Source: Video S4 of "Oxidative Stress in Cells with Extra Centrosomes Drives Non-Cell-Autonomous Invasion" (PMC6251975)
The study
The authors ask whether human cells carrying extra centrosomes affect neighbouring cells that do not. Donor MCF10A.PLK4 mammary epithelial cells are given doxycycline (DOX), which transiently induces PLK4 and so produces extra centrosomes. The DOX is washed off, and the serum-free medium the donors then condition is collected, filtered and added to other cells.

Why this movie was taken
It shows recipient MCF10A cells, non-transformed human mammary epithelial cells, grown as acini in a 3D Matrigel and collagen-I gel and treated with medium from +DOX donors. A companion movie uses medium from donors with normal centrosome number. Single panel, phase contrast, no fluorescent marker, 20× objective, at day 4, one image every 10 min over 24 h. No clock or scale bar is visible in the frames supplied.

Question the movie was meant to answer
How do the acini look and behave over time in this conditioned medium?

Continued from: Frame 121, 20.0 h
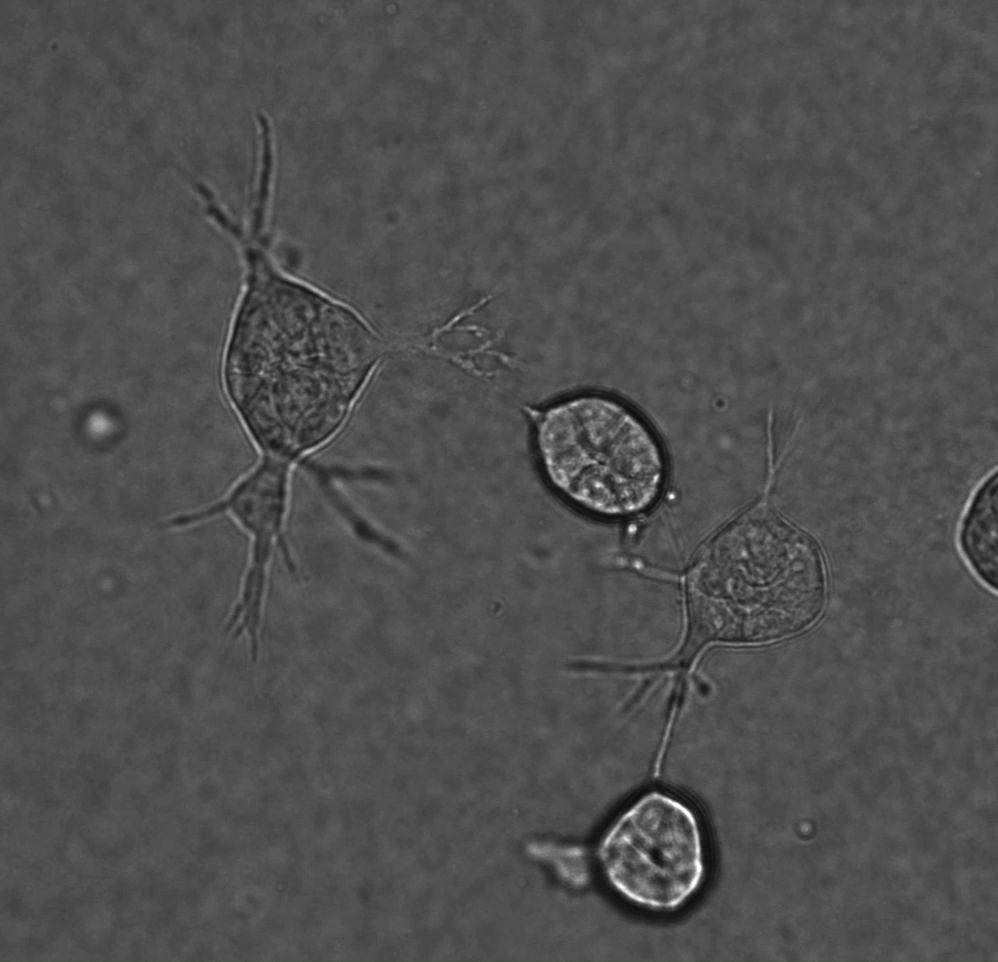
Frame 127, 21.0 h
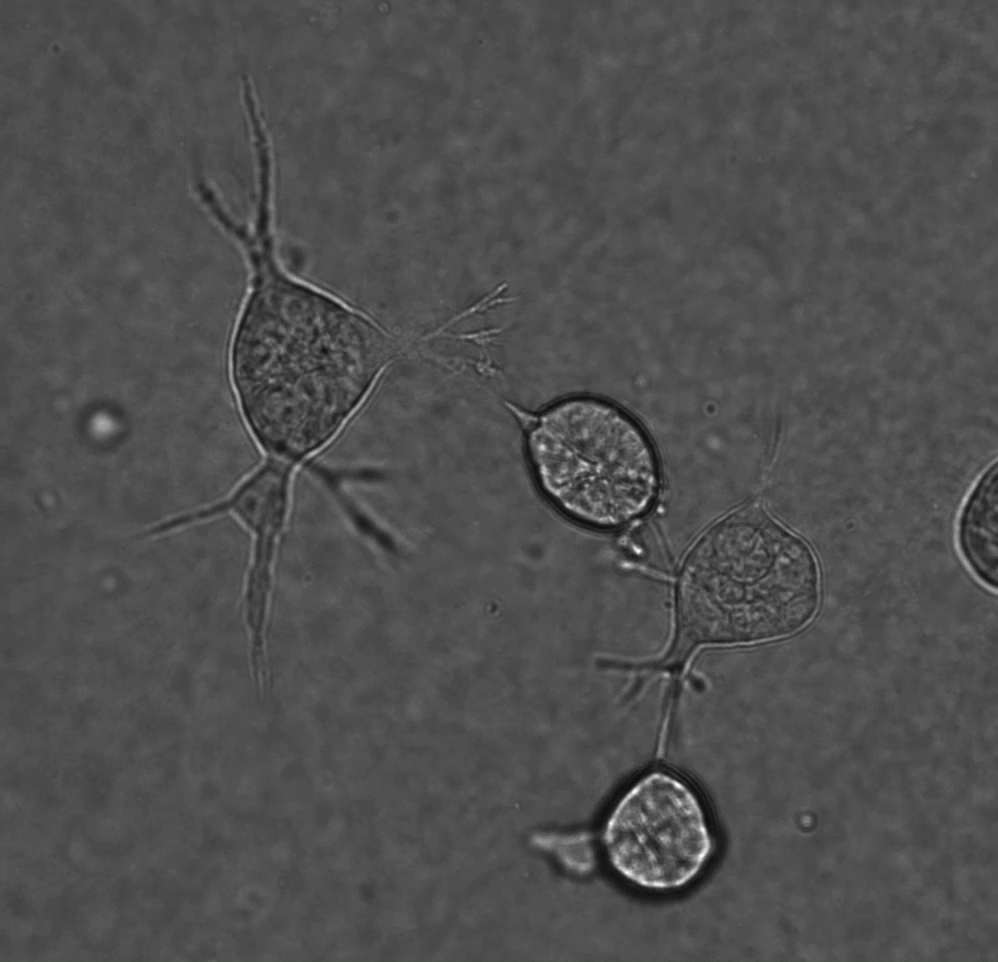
The acini now seem to be joining into a chain under tension. The central acinus draws its spike out toward the large one until it is roughly twice as long on a broader base, and by 21.0 h a faint line bridges most of the gap to the large acinus's fan. This could be a thin protrusion or collagen pulled taut, so contact remains unproven. On its other side, the beaded stalk comes to lie against the moving acinus's middle process as that process shortens, suggesting cell contact there. The moving acinus reels the edge acinus closer along a shortening arm and withdraws its free side arm, mostly late, so its traction probably concentrates on coupled directions. A rounded outline inside it, already traceable at 20.0 h and clearer by 20.5 h, could be a rearranging or rounding cell.

The large acinus re-extends its straight upper arm, mostly by 20.3–20.5 h. Its lower cell resolves a frayed tip into one longer process and lengthens its side process, stretching between two anchors, yet stays attached.

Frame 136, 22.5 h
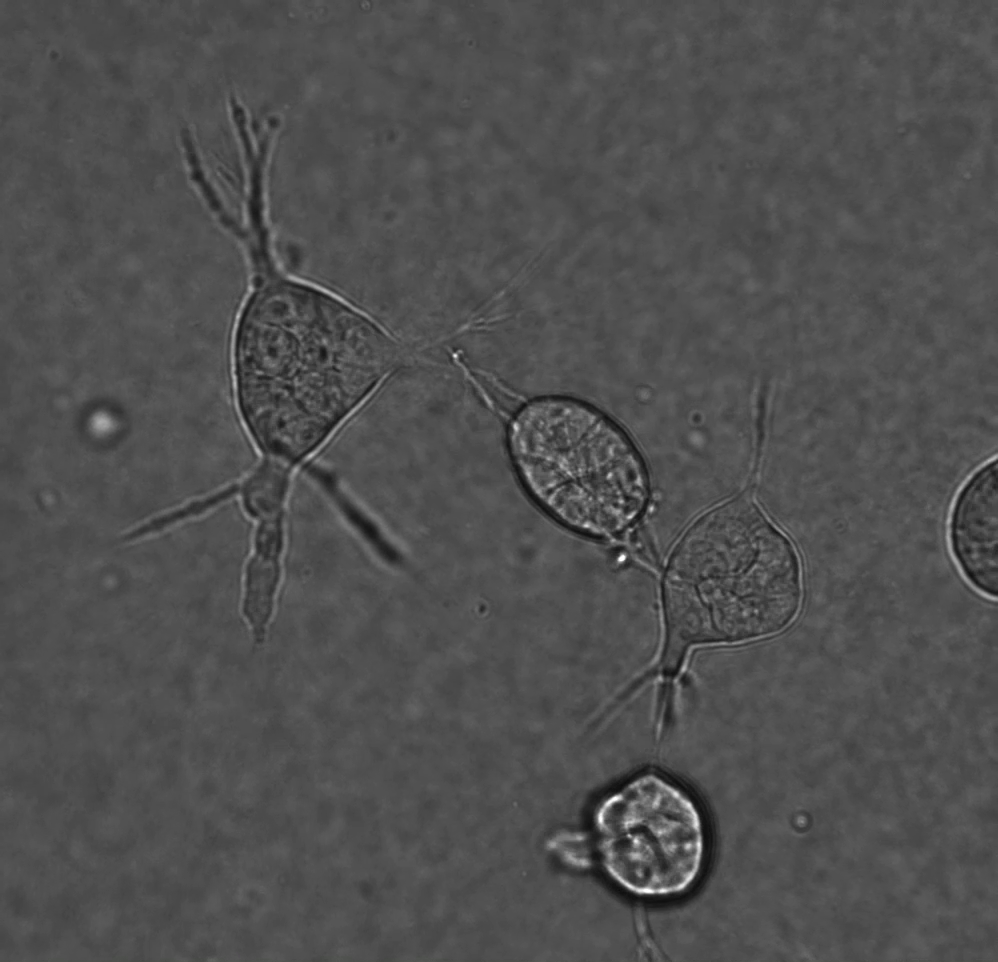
The central acinus now links to the large one. One branch of the large acinus's fan condenses into a bright knot from 21.3 h, and between 22.0 and 22.3 h two straight strands abruptly join that knot to the central acinus, which elongates along the same line. Direct adhesion between protrusions is now likelier than taut collagen alone, though unproven without label. The moving acinus also shifts toward the central one, as its rounded internal outline dissolves without visible division, favouring rearrangement.

At the other end, the link to the edge acinus thins and parts from its halo by 22.5 h. That acinus has grown a process from its opposite side since about 21.3 h, so opposing traction may be loosening the joint. Its probable emerging cell shortens toward the body.

The large acinus's lower cell withdraws its leading tip, mostly after 22.0 h, leaving a thick, constricted column: a contracting cell, or several cells in file. Its club resolves to one process, and its straight upper arm forks.

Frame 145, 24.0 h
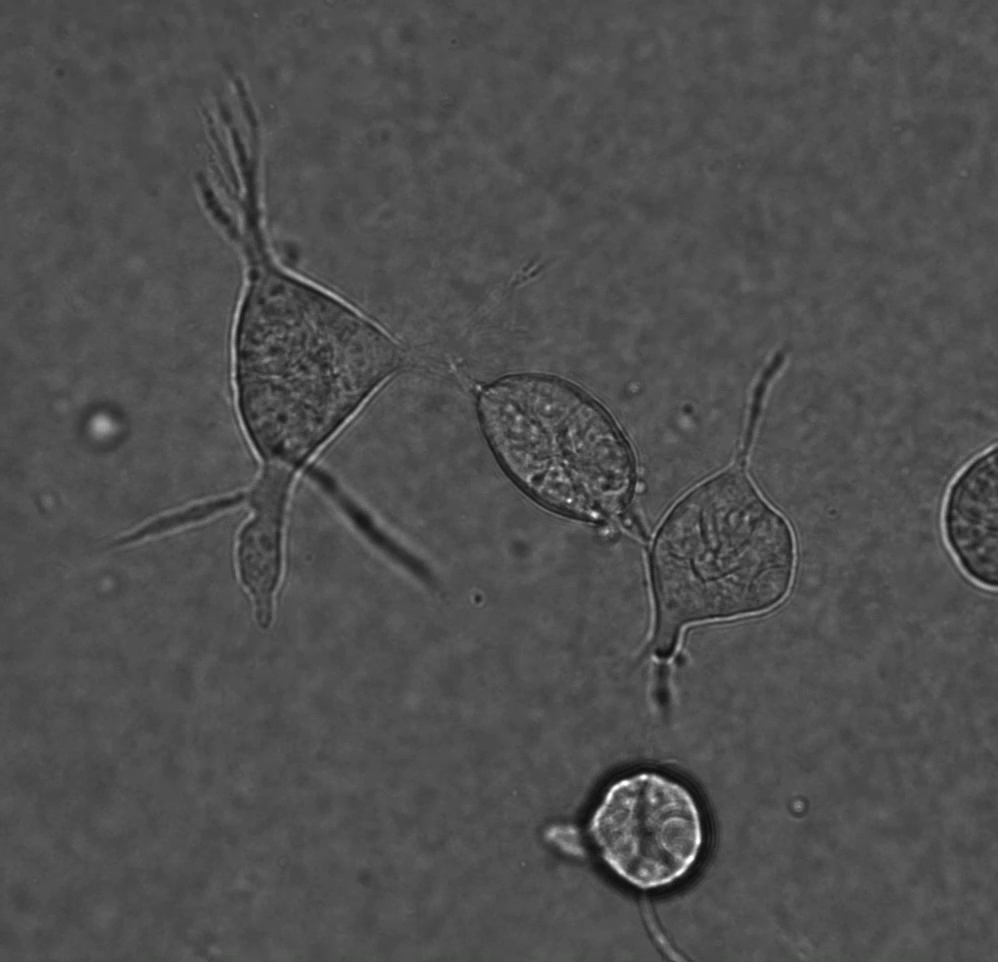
The link between the moving and edge acini fails, and the chain contracts toward the large acinus. The edge acinus keeps its point until 22.7 h, then loses it by 23.0 h and becomes circular. This quick recoil strongly supports the earlier view that tension held the point. The moving acinus retracts its side arm over the next hour, shortens its lower arm and shifts toward the central acinus, while the spike away from its front lengthens.

The central acinus draws out at both ends and advances toward the large one as the strands between them shorten to a stub. The knot hardly moves, so it probably serves as an anchor along which actomyosin reels the acinus in; direct cell-cell adhesion remains unproven.

The large acinus regrows several slender upper processes by about 23.3 h and extends its club process. Its constricted lower column smooths into one spindle, favouring a single contracting cell over a file. No cell has visibly escaped by the end: invasion stays protrusive and cohesive, and attributing it to the medium still needs the companion movie.

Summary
MCF10A acini behave here as cohesive clusters whose surface cells probe the gel with protrusions, probably actin-driven, and pull on it, probably through integrins and actomyosin. The large acinus was already protruding from both poles at 0 h. It extended, branched and withdrew processes throughout, and from 10.7 h a probable cell body sat in its lower process without leaving. The two compact acini first cycled through bulges. One was carried with its surrounding gel until about 11.3 h, put out spikes by 11.7 h, then advanced behind anchored arms by more than its own width; gel just behind it followed about two-thirds as far. The central one stayed rounded until about 17 h, grew a taut point toward the large acinus by 20 h, and joined its fan by strands at 22.0–22.3 h. The lower edge acinus became coupled to the moving one by 18.7 h, then lost its drawn-out point by 23.0 h, as if tension had been released. From 11.3 to 24 h the gel that could be tracked shrank by about 11–13% along each axis, converging on the acini. By 24 h the three upper acini formed a contracting chain. No cell visibly escaped, so invasion remained protrusive and cohesive.

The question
In this medium, acini become invasive in shape but unequally and at different times. Smooth, compact acini at 0 and 8.8 h give way to spiked, elongated and linked ones at 15.2, 18.7 and 24.0 h, while the bodies stay cohesive and contract the shared gel. The movie clearly answers how these acini look and behave. It only partly addresses the wider question: the pattern fits donor cells releasing a pro-invasive factor, but at least one acinus had protruded before filming, and only five are in view. Another movie of the study in the same format shows three larger acini that send out no processes for 24 h, in gel that strains by less than 1%; its condition could not be confirmed, so it shows that strain is not inevitable but cannot stand in for the control. Untreated MCF10A acini of the same age can also protrude, though rarely: 8% by 16 h in one study (PMC3944432). Neither outgrowth nor its timing can yet be credited to extra centrosomes.

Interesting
1. Acini may guide one another mechanically. Protrusions point toward neighbours, gel converges between acini, and a drawn-out point recoils when its link fails. Local gel strain is measured here; guidance is not shown, since gradients or chance could also align protrusions. In MCF10A acini given a tumour promoter, actin-containing protrusions also became bridges and acini clustered with E-cadherin contacts intact (PMC3944432). In acini placed on a stiff substrate, the traction needed myosin II (PMC8394122). Laser cutting of links and myosin II inhibition would test guidance here.

2. A change in the whole acinus may precede invasion. Within its halo, the outline of the acinus beside the central one enlarges in area by about 40% between 5.3 and 8.8 h, before its spikes; the central one's enlarges by about 28% between 16.0 and 18.7 h, as it starts to protrude. Growth alone seems too slow, so swelling, spreading or movement through focus is likelier, especially as the halo thins at the same time; my confidence is low to moderate. Confocal volume measurement over time would decide.

3. Escape may be limited separately from protrusion. A probable cell stayed in the large acinus's stub for about 13 h. Junctions, basement membrane or nuclear squeezing could hold it; I am moderately confident. Nuclear, E-cadherin and laminin labels, with junction or protease perturbation, would distinguish these.

